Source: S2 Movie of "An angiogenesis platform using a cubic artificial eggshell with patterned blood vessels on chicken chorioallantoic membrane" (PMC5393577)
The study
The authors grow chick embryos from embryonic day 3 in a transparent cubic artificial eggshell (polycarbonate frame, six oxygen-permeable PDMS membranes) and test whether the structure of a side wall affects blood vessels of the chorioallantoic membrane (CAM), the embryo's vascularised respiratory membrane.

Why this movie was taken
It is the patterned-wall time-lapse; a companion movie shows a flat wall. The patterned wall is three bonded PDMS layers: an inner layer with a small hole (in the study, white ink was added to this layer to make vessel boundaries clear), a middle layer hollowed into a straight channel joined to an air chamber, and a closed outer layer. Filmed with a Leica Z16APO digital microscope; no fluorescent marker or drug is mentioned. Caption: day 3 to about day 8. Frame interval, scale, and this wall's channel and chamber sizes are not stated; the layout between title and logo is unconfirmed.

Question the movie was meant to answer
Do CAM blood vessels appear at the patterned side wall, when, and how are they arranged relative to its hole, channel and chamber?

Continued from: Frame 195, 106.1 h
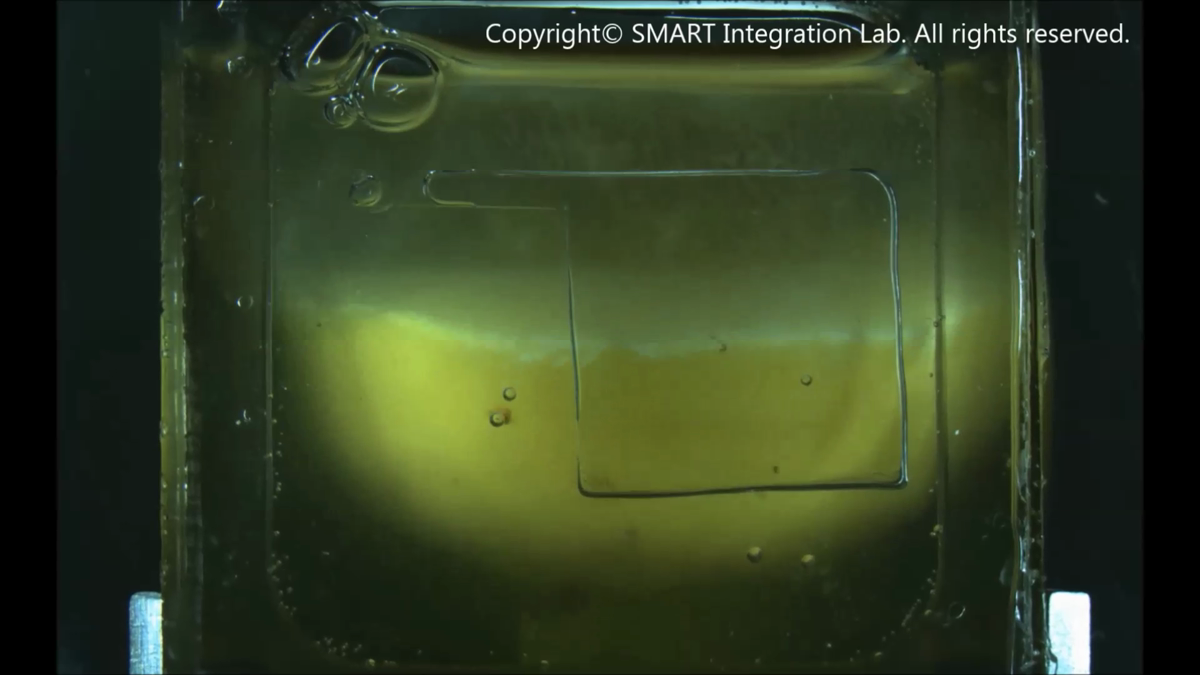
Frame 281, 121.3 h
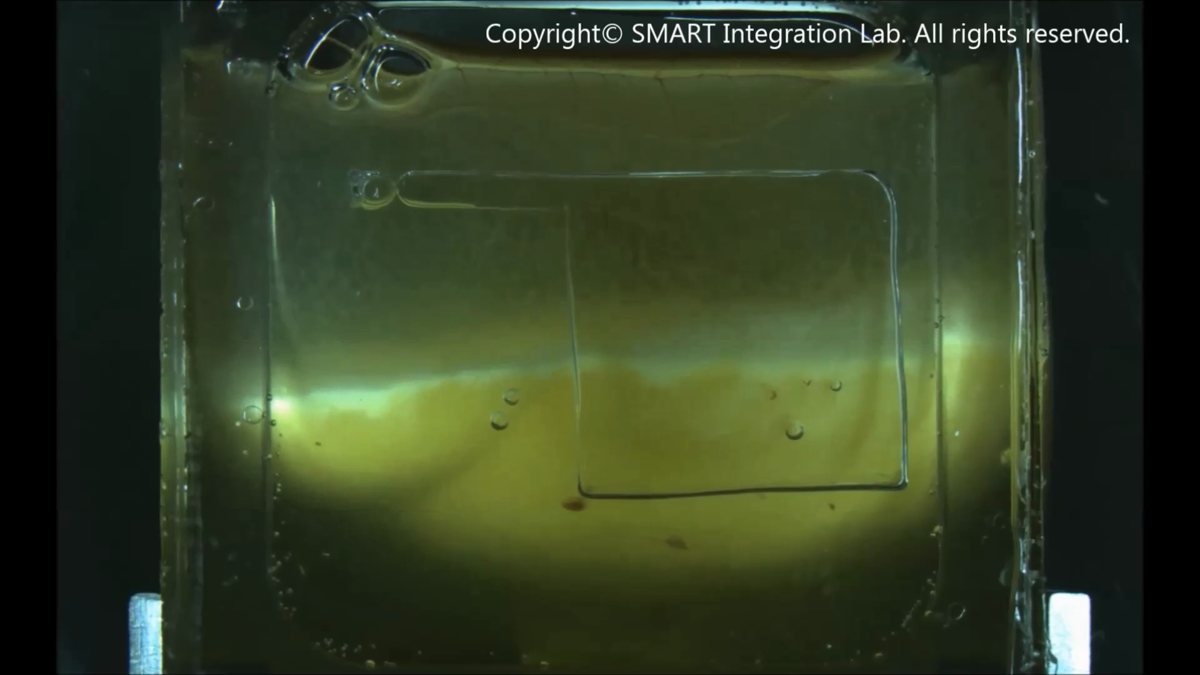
The first blood vessels reach the patterned wall from above while the yolk is still sagging. By about 114 h a few short, dark marks stand at the top rim, one with side branches. By the end of this interval several thin vessels run down from the rim, the longest covering most of the way to a curved membrane edge that descends toward the chamber. Tissue inside the edge is browner than the fluid outside it, as expected of a blood-bearing membrane. These vessels enter as part of an expanding sheet and remain well above the hole, channel and chamber, so they show arrival rather than attraction by the pattern.

This edge may be the yolk sac's area vasculosa, whose outer limit in normal eggs is a ring vessel, the sinus terminalis, and which reaches the yolk's equator by about day 4-5 (PMC11785533). A short, blood-coloured line along the edge near the chamber's far side fits that, though the rest of the edge is too faint to tell.

Below, the yolk sags and folds, mostly early on: its boundary drops on the flank nearest the channel end and a dark crease sharpens into two lobes. The channel's air advances to the small round feature beyond it, probably the hole, perhaps as evaporation draws liquid away.

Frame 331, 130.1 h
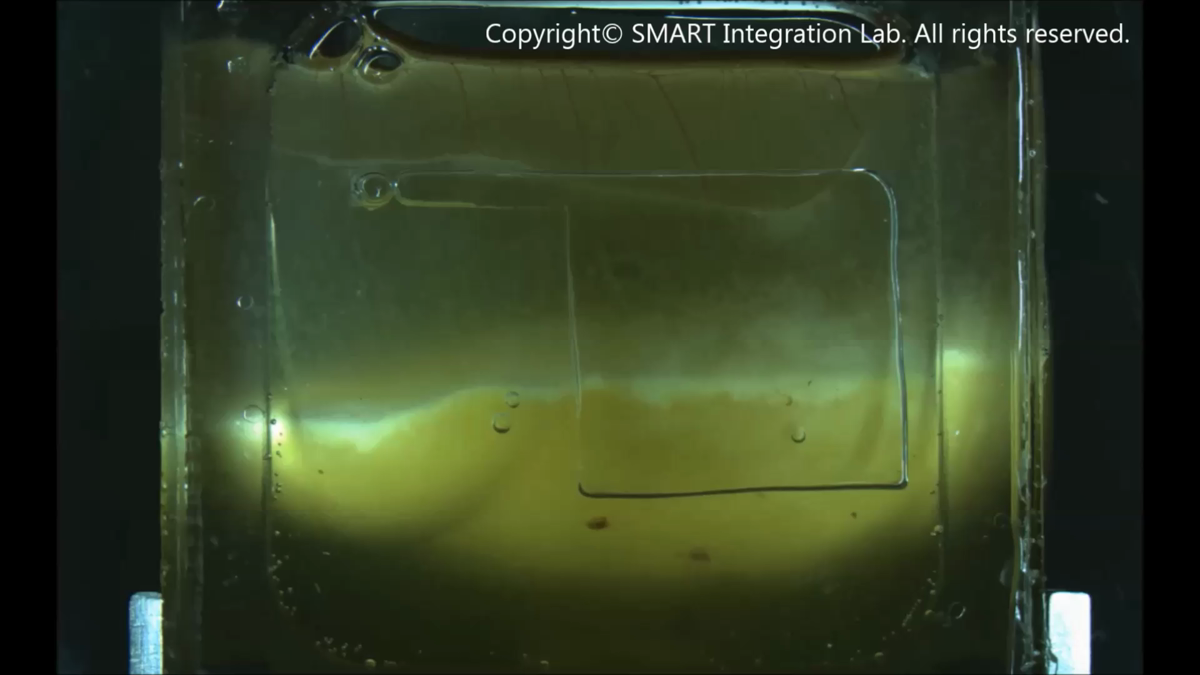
The vascular membrane keeps descending over the patterned wall from above, and its vessels lengthen behind its edge. Several thin, blood-coloured lines, some forked, extend down from the top rim. The membrane's edge moves steadily down by about a fifth of the chamber's height, to just above the hole end of the channel and across the upper chamber.

The vessels spread across the wall's breadth and stop short of the channel, without converging on it; the longest only reaches the chamber's upper edge. This fits a membrane expanding from above better than attraction by the pattern. A short, blood-coloured stretch of margin runs along the edge near the chamber's far side early in this interval, and the tissue behind the edge is tinted by blood. Both favour the yolk sac's area vasculosa, although the allantois cannot be excluded from the side alone. Endothelial growth probably lengthens the vessels, but sliding membrane may carry them too.

Below, the yolk keeps sinking: its boundary and the brown patches drop while the wall bubbles barely move, so the fluid above deepens.

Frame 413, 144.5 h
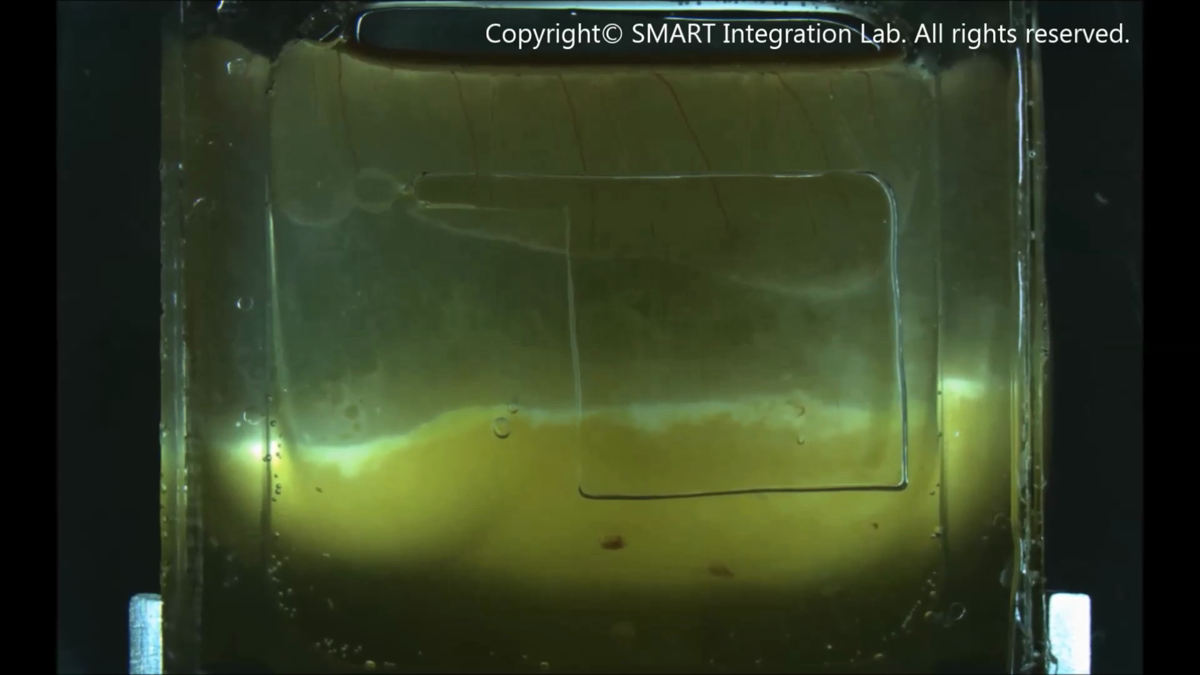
The vascularised membrane has now spread over the channel and the chamber's upper part, and it has begun to catch on the hole. Several blood-filled vessels run down from the top rim, and the central ones now cross the upper chamber boundary. They remain roughly parallel and well separated. The edge descends by about a fifth of the chamber's height on both the channel and chamber sides, so membrane arrival still explains the vessels' layout better than attraction.

At the hole itself the tissue behaves differently. As the front passes, the bubble there disappears and a pale ring forms around a darker centre, while the edge bulges lower on either side and stays notched at the hole. One vessel ends close to the ring. The channel's air boundary retreats toward the chamber, so fluid, or membrane pressed against the opening, is probably starting to enter. This is the first sign that the pattern is changing the membrane's shape, and it looks mechanical.

A pale margin without resolved vessels leads the front. No complete marginal vessel is visible now, but a faint or out-of-focus one could be missed, so this does not argue against yolk sac. Endothelial growth and sliding probably both lengthen the vessels.

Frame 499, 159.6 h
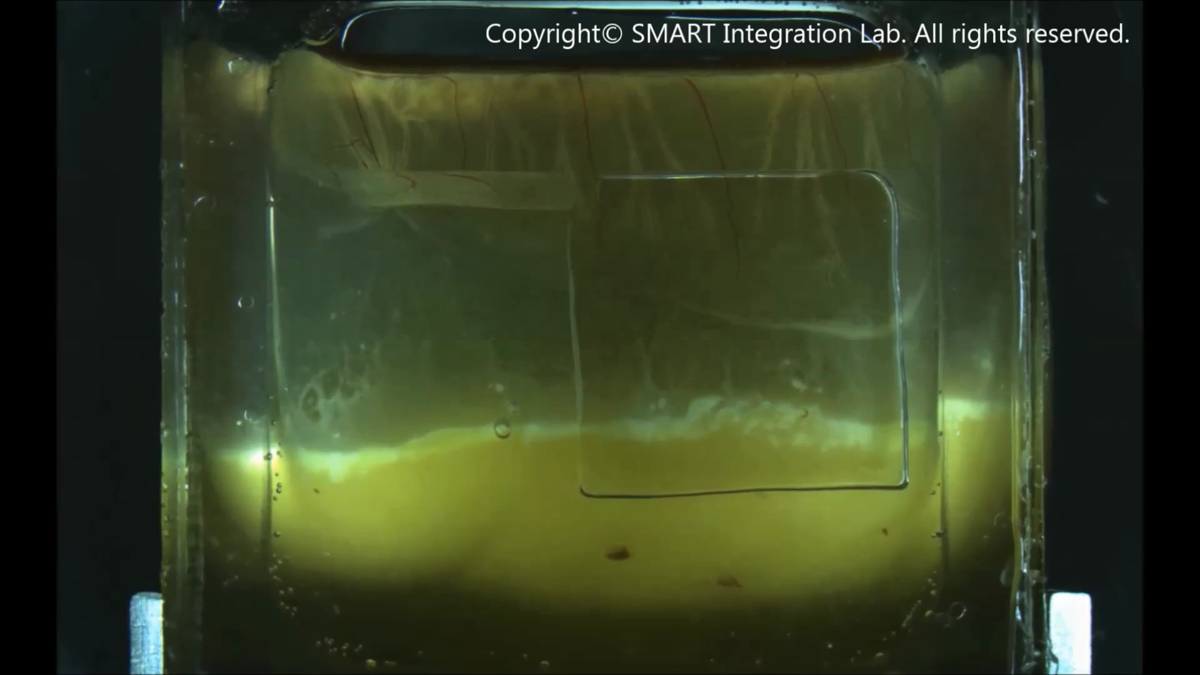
The vascular membrane pushes through the hole and along the channel, carrying blood vessels with it. A pale tongue with a blunt, sharp-edged tip leaves the hole and crosses about two thirds of the channel between about 150 and 156 h, then slows near the chamber. Clear fluid separates its tip from the retreating air, so the tongue is tissue rather than the fluid front itself. Vessels on the tongue lie along the channel and travel toward the chamber, while the vertical vessels behind it are hidden where it passes, which places it within the wall.

Vessels and pale streaks beside the hole swing from nearly parallel into a fan that converges on it. There the membrane's lower edge stops descending and is drawn slightly up, whereas over the chamber it keeps descending. Together these movements suggest that membrane is being pulled or pressed inward. A sudden advance shared by tissue and vessels fits herniation better than oxygen-guided sprouting at the tip. Air diffusing out through the gas-permeable wall could provide suction, or pressure inside the cube could push; neither was measured.

Vessels over the chamber still run mostly straight down. Pale, forked streaks sharpen between them, and below, the yolk sinks slightly and its whitish edge breaks up.

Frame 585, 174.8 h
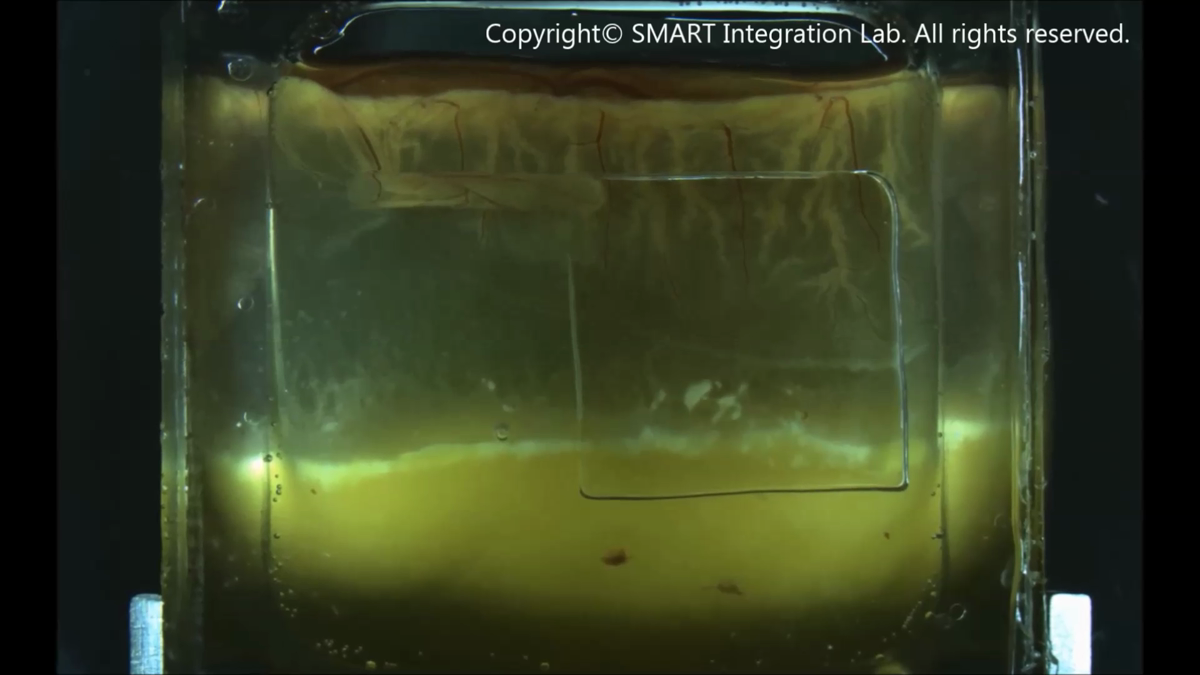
The membrane tongue reaches the chamber's near corner, and its vessels now run clearly along the channel. Clear fluid fills that corner first, behind a curved air boundary, and the blunt tip follows more slowly than it crossed the channel. A hooked vessel nearer the hole moves inward about twice as far as the tip, so tissue is still feeding through the hole and crowding or folding within the tongue. By the end another vessel bends through the hole itself, and long blood-filled lines and folds lie lengthwise beyond it. The channel has therefore aligned vessels by confining the membrane that carries them.

Over the chamber, vessels still do not converge. The main ones darken, a side branch appears on the one nearest the tongue, and a few thin vessels reach below the chamber's upper third.

Pale streaks between them widen into forked trees, one splaying into fine twigs. Pale trees and blood-filled vessels shift by different amounts, so they may lie in separate layers, perhaps yolk sac folds lined with yolk-filled endoderm; poorly filled vessels or sheaths remain possible.

The upper membrane slumps, faster late, exposing a red-brown, vessel-bearing surface. Vessel descent is thus not all growth. The lower membrane edge sinks slowly, and the whitish yolk margin fragments.

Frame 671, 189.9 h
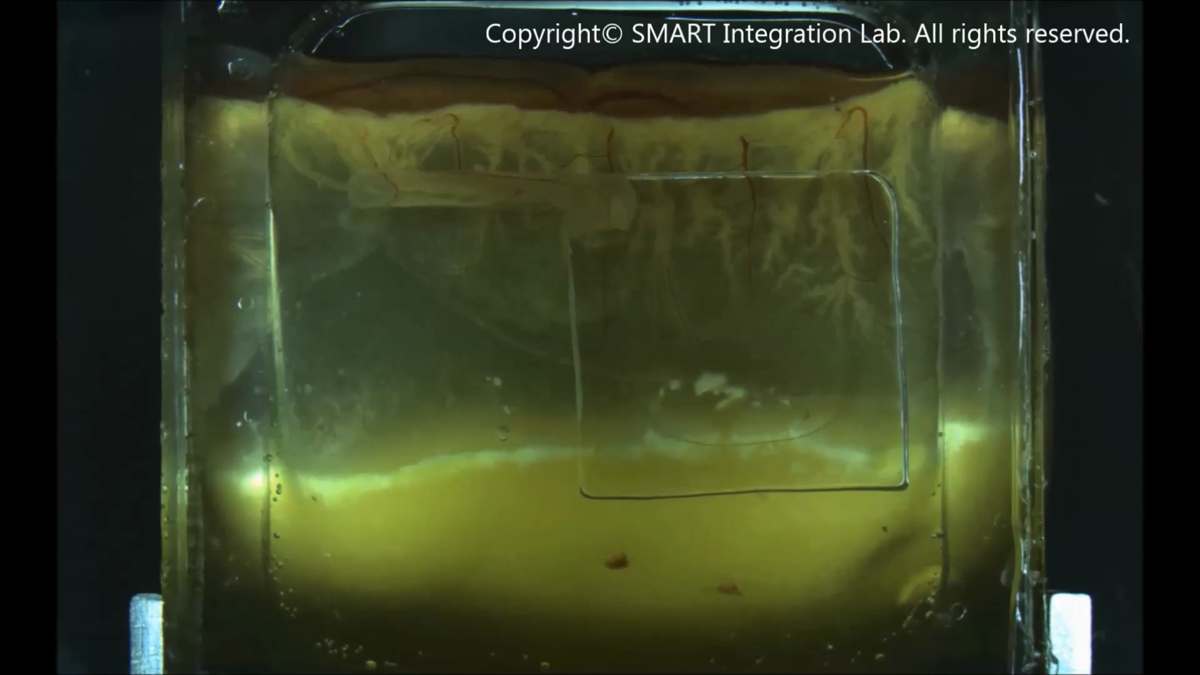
The membrane tongue pushes on into the chamber's near corner, where it widens and turns downward, and its blood vessels extend with it. A long vessel lies along the channel and reaches toward the tongue's tip, and another still bends through the hole, although the vessel leading down to the hole fades, perhaps through tilting or reduced filling. The vessel nearer the hole again shifts inward at least as far as the tip, so more membrane is still entering. Alignment with the channel therefore persists, set by confinement as far as the movie shows.

The vascular membrane outside keeps sagging. The pale rim drops further, exposing more of the red-brown surface behind. Over the chamber, the main vessels' upper bends descend while their lower ends advance little, so this movement is mostly tissue slumping. One thin vessel does lengthen to about halfway down the chamber, then holds.

Beneath the channel, a nearly transparent sheet spreads, with rounded, scalloped lobes and a slanting edge that reaches toward the chamber. A short vessel with a pale sheath hangs within it at first, so it is probably the vascular membrane's leading margin, though an underlying fold is possible. A thin arc appears near the yolk surface, and late on the yolk creases on the chamber-side flank, suggesting renewed folding.

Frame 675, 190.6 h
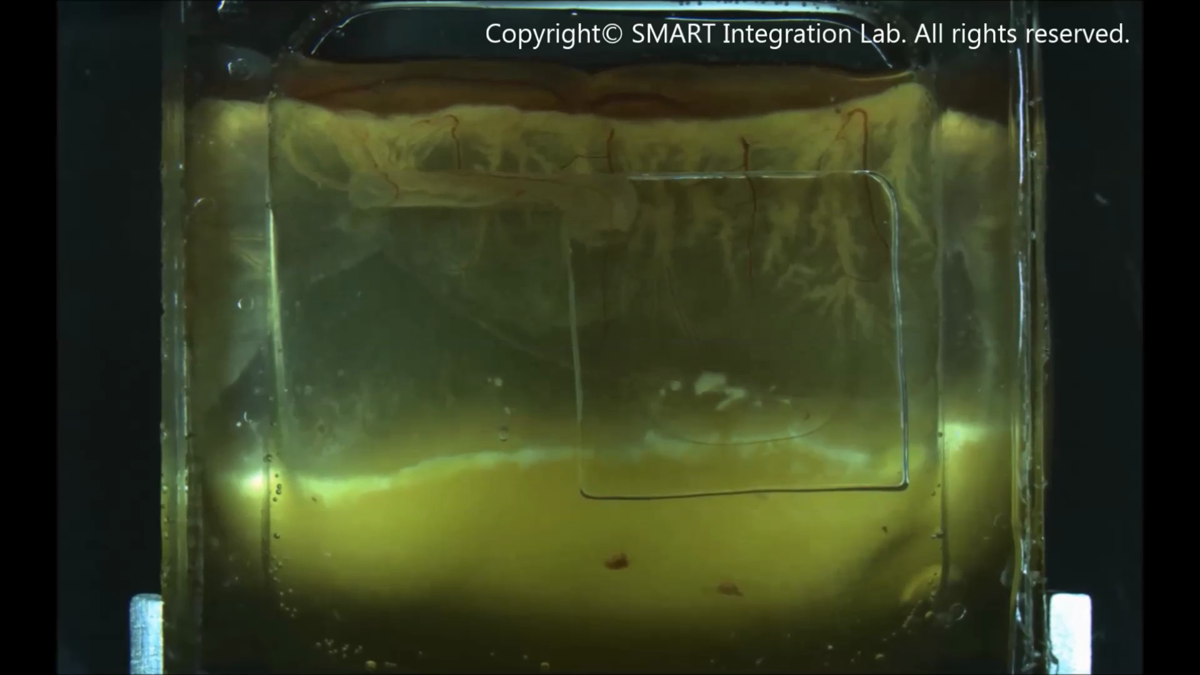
The vascular membrane holds its arrangement over this short interval, with no new branch and no measurable advance of its vessels. The blood-filled vessels over the chamber keep their bends and lower ends, the pale trees keep their splayed twigs, and the membrane tongue stays in the chamber's near corner. Any further sag of the upper rim is too slight to separate from frame-to-frame variation. The yolk boundary, its crease and the brown patches also stay put, so the renewed folding has not visibly progressed.

This stillness is uninformative about growth rate, because sprouting and remodelling normally take hours to become visible at this magnification. The vessels in the channel persist: one bends through the hole, and another runs lengthwise toward the tongue's tip. The tongue hides the vertical vessels that pass behind it, so lines seen on it probably belong to the tongue, inside the channel. Flow through them is not resolved here, so their blood colour shows filling but not circulation.

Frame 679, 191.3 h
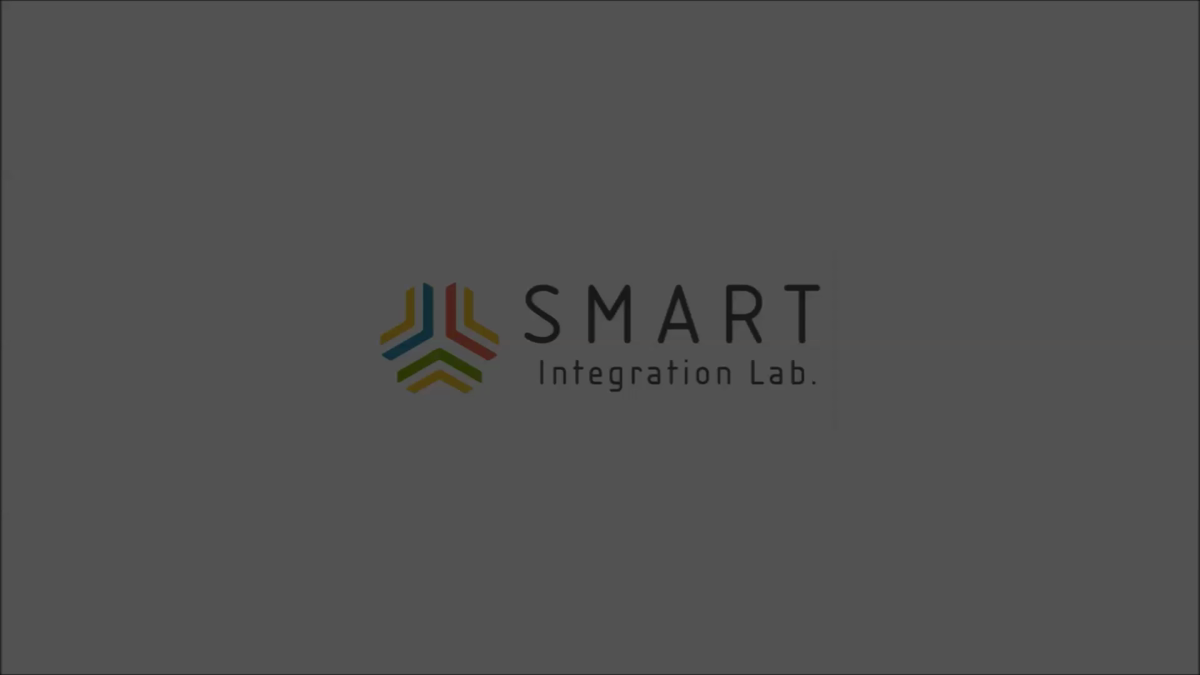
The embryo and its membranes are now out of view: the recording has given way to the lab logo, so vessel growth cannot be followed further, and the disappearance is not a biological change.

The last tissue view leaves a fuller answer than expected. Blood vessels did reach the patterned wall, descending from above with a spreading, sagging membrane. If the tissue sequence runs evenly from day 3 to about day 8, they first appeared just before day 4, earlier than my labelled hours suggested. In normal eggs the allantois and chorion begin to fuse only at about day 5 (PMC4821564), while the yolk sac's area vasculosa reaches the yolk's equator by day 4-5 (PMC11785533), so the first arrivals were probably yolk sac vessels.

Most vessels stayed roughly parallel over the chamber. At the hole they converged, and membrane carrying vessels entered the channel and lined up along it. In the flat-wall companion, vessels also enter from above but spread downward in a broad fan, with no such point of convergence and no tongue. Confinement and inward pressure or suction explain the alignment without oxygen guidance.

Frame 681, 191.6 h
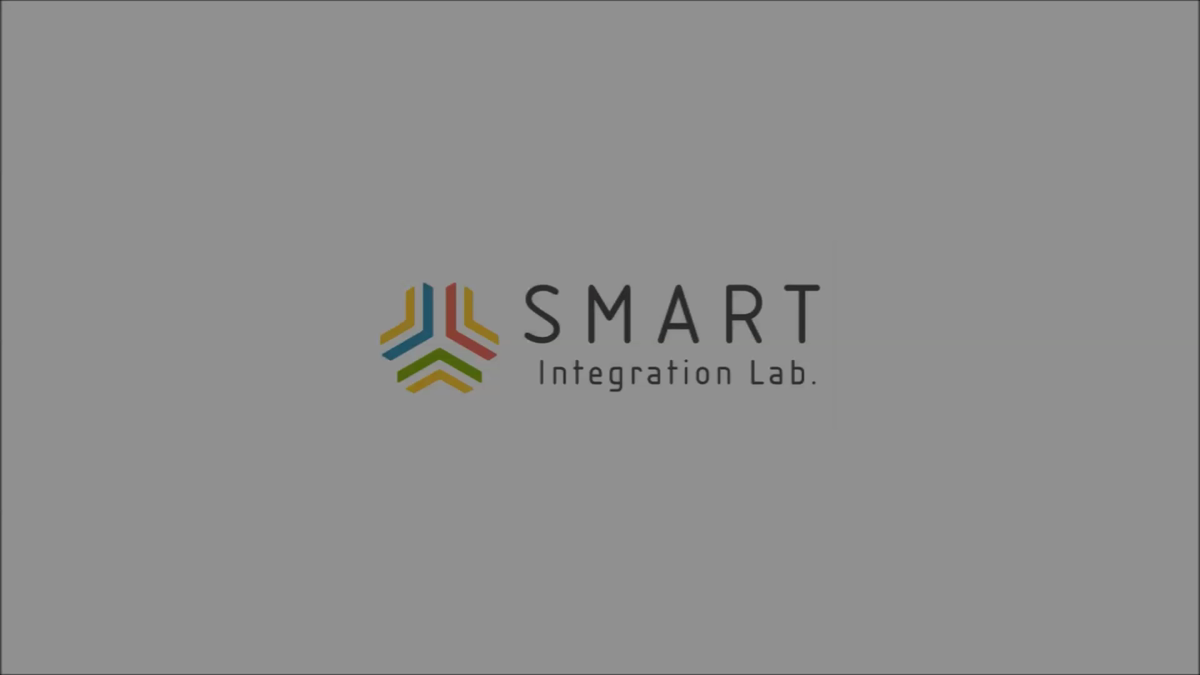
The embryo and its membranes remain out of view: only the lab logo brightens, so this interval adds nothing about vessel growth or the response to the patterned wall.

The identity of the vessels matters for what the experiment tests, because yolk sac and CAM vessels grow in different layers and for different work. A further clue comes from the flat-wall companion, where the first vessels end at a thin, blood-filled line that bounds the advancing tissue. That is the expected position of the sinus terminalis, the ring vessel at the edge of the yolk sac's area vasculosa (PMC11785533). Only a short, fainter stretch of such a margin was visible at this patterned wall. Early vessels here were therefore probably yolk sac vessels, whereas the red-brown surface uncovered late at the top could include allantois or CAM. By day 8 the CAM normally covers about 75% of the inner shell surface (PMC4821564), so overlap at later times is likely. Which layer supplied the tongue in the channel stays open; following its vessels back to vitelline or allantoic stalks would settle it.

